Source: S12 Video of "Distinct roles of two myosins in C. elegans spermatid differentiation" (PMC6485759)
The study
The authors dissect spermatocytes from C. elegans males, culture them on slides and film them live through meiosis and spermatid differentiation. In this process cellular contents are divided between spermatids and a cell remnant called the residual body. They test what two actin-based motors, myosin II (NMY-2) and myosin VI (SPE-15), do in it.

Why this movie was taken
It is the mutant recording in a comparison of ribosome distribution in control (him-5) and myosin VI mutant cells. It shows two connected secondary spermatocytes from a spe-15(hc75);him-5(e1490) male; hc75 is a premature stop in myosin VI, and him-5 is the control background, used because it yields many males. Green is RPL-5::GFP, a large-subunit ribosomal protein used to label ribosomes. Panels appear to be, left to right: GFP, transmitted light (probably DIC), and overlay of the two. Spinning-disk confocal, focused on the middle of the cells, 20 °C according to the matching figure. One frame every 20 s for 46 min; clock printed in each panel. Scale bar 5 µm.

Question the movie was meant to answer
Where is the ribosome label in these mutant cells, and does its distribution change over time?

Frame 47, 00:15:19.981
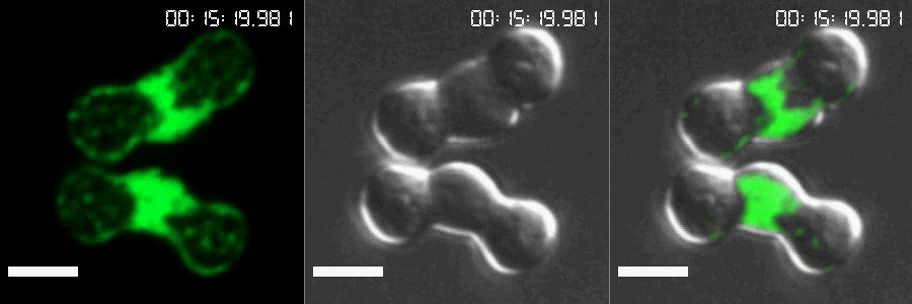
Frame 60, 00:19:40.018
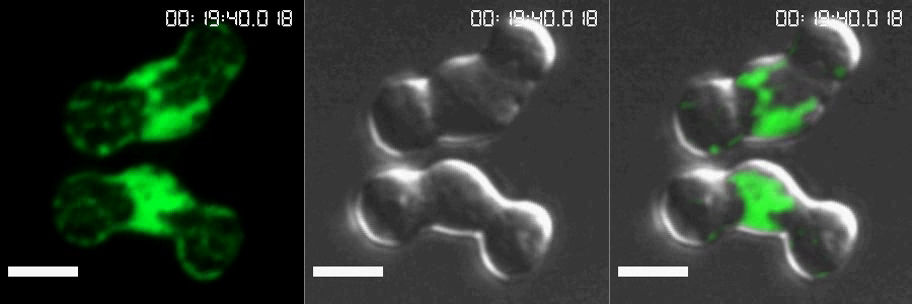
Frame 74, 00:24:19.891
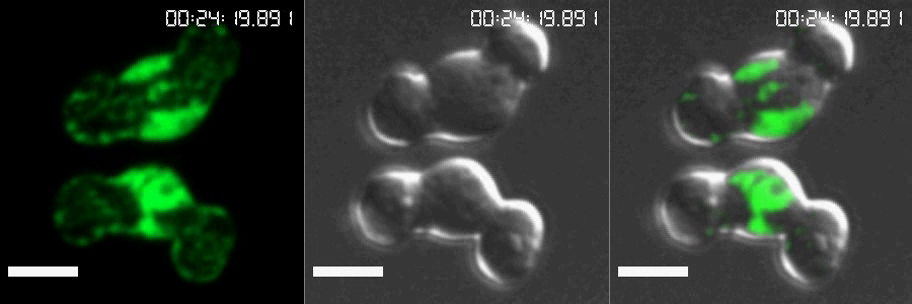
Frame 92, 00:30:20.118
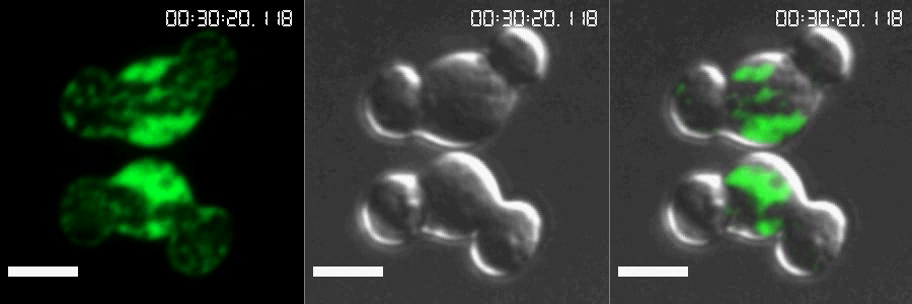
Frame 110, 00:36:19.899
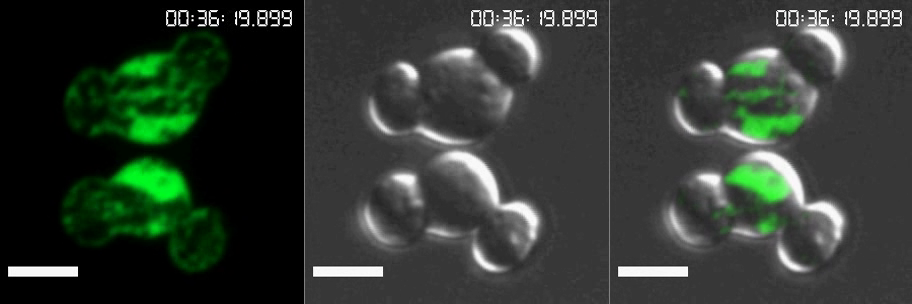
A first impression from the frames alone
A ribosome-poor corridor opens between the two future spermatids and pushes the ribosome pool aside. In the frames, both cells first have a solid ribosome mass across the bridge, and both later show RPL-5::GFP-poor material along the lobe-to-lobe line. In the upper cell it runs through the middle, with pools on either side. In the lower cell it runs along the flatter side, and the main pool becomes a lateral cap under the dome, after the bridge breaks at about 32:20. The notes describe intrusion cell by cell; the shared geometry suggests that spermatid contents reconnect with each other. In wild type the residual body lies between spermatids as a barrier. Inference: without myosin VI nothing holds spermatid-bound contents at the necks, so they spread along the axis and displace ribosomes sideways.

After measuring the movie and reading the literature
Ribosome pool pushed aside when sperm fail to separate
In both of two filmed worm sperm-forming cells lacking myosin VI, the ribosome-filled remnant between two unfinished sperm later opens to ribosome-poor material, probably sperm contents sliding back, and the ribosomes stay in pools at the sides rather than mixing evenly.

Three decisive tests cannot be run on these files: a z-stack, a second marker for spermatid contents, and photoconversion of one lobe. So where the dim material comes from, and whether two sister spermatids truly rejoin, is inference. What can be seen is one plane of two cells.

In normal C. elegans, ribosomes are swept into a residual body between two spermatids, then each neck closes. In the control movie both residual bodies stay blocked by ribosomes (0 of 2 open; barrier 0.68-0.89 of pool brightness; Fig 1E).

Without myosin VI both cells first build a similar plug, and in 2 of 2 it later opens. The upper barrier falls from about 0.6-0.7 to 0.27 between frames 66 and 76; the lower follows about five minutes later. Timing holds for margins of 7-13 px; a 4 px margin lets the path skirt the blurred edge and shrinks the drop. The ribosomes end up at the sides in the upper cell and under the dome in the lower. Details of the first reading fail: the upper cell has two channels around a surviving strand, the lower bridge fades rather than breaking at 32 min, and the path is ribosome-poor, not empty.

Lobes roughly halve in area as the central body nearly doubles, and fronts are continuous with the lobes. Retraction of lobe contents is the simplest account. Against simple pushing, the lower bright pool loses about a quarter of its area and the upper one does not compact at the lowest threshold, so some mixing is likely. Probable refocusing at frames 47 and 128 changes the picture; both openings lie between, but ribosomes may still close the path out of plane.

The paper supplies the likely cause: 0 of 36 spe-15 spermatids seal, they retract, and mitochondria and nuclei return. A second allele shows lobes absorbed in DIC. Myosin VI's action at the necks is not tested by this movie. Fig 3D prints these cells at 37 min, with arrows and text only on ribosomes kept in spermatids. Fig 7A draws ribosomes and mitochondria intermixed at the end. What is left as new is small: the timing, and side pools that outlast the opening in these two cells. Searches found no other description, but Kelleher et al. 2000 was not readable.

Verdict: a real pattern, the ribosome side of a known retraction phenotype.

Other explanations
1. Ribosome-excluding bodies arising inside the RB, about 8%. For: control RBs have small round holes and a round hole appears in the lower pool by frame 78. Against: fronts continuous with lobes; lobe area falls.
2. Section change as the whole cause, about 10%. For: jumps at frames 47 and 128 alter the pattern at once, and frame 128 raises the upper barrier. Against: gradual opening in 2 of 2 cells at different times between the jumps, with DIC shape change. Ribosome-rich cytoplasm closing the path above or below remains quite possible.
3. Dispersal, dilution, bleaching or degradation as the main cause, about 7%. For: lower bright area falls by about a quarter. Against: pools stay bright at the sides and summed GFP changes little.
4. Retained cytoskeleton, such as the spe-15 microtubules in S3D Fig, shaping the upper cell's strand and two channels: about 25% as a contributor, untested.

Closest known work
Nearest: PMC6485759 (opened; the source). Same mutant and same cells; retraction returning mitochondria and nuclei to the RB is reported, and Fig 3D prints the geometry unremarked. Left as new: the timed opening of the ribosome plug in 2 of 2 cells and the persistence of side pools, which Fig 7A's intermixed cartoon does not show.
PMC8021524 (opened at passages; review): spe-15 segregation and cytokinesis defects; no pool geometry in passages read.
PMC11040104 (opened at passages): cites Kelleher et al. 2000 for gross RB and budding defects.
PMC9713428 (opened at passages; Auanema): normal and X-dependent partitioning, no backflow in passages read.
PMC3154908 (abstract only): Drosophila myosin VI and actin cones.
Kelleher et al. 2000 did not come up in the searches and was not read; it could already show this.

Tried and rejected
- Lobe-mean GFP as a test of ribosome reflux: noisy, stepped near the focus jumps.
- RB bright fraction: jumps at frame 47; replaced by areas at four thresholds, which do not all support pure displacement.
- 4 px edge margin in the bottleneck test: admits a blurred edge route; reported as weakening the contrast.
- Control bottleneck with small discs: some frames unconnected, no value.
- Honeycomb after frame 128 as new vacuolation: it appears at the probable refocus.
- S10 as a repeat: no ribosome or organelle contrast.
- An axial band in S13 DIC: granules appear near necks and later fill the RB, but no band is resolvable.

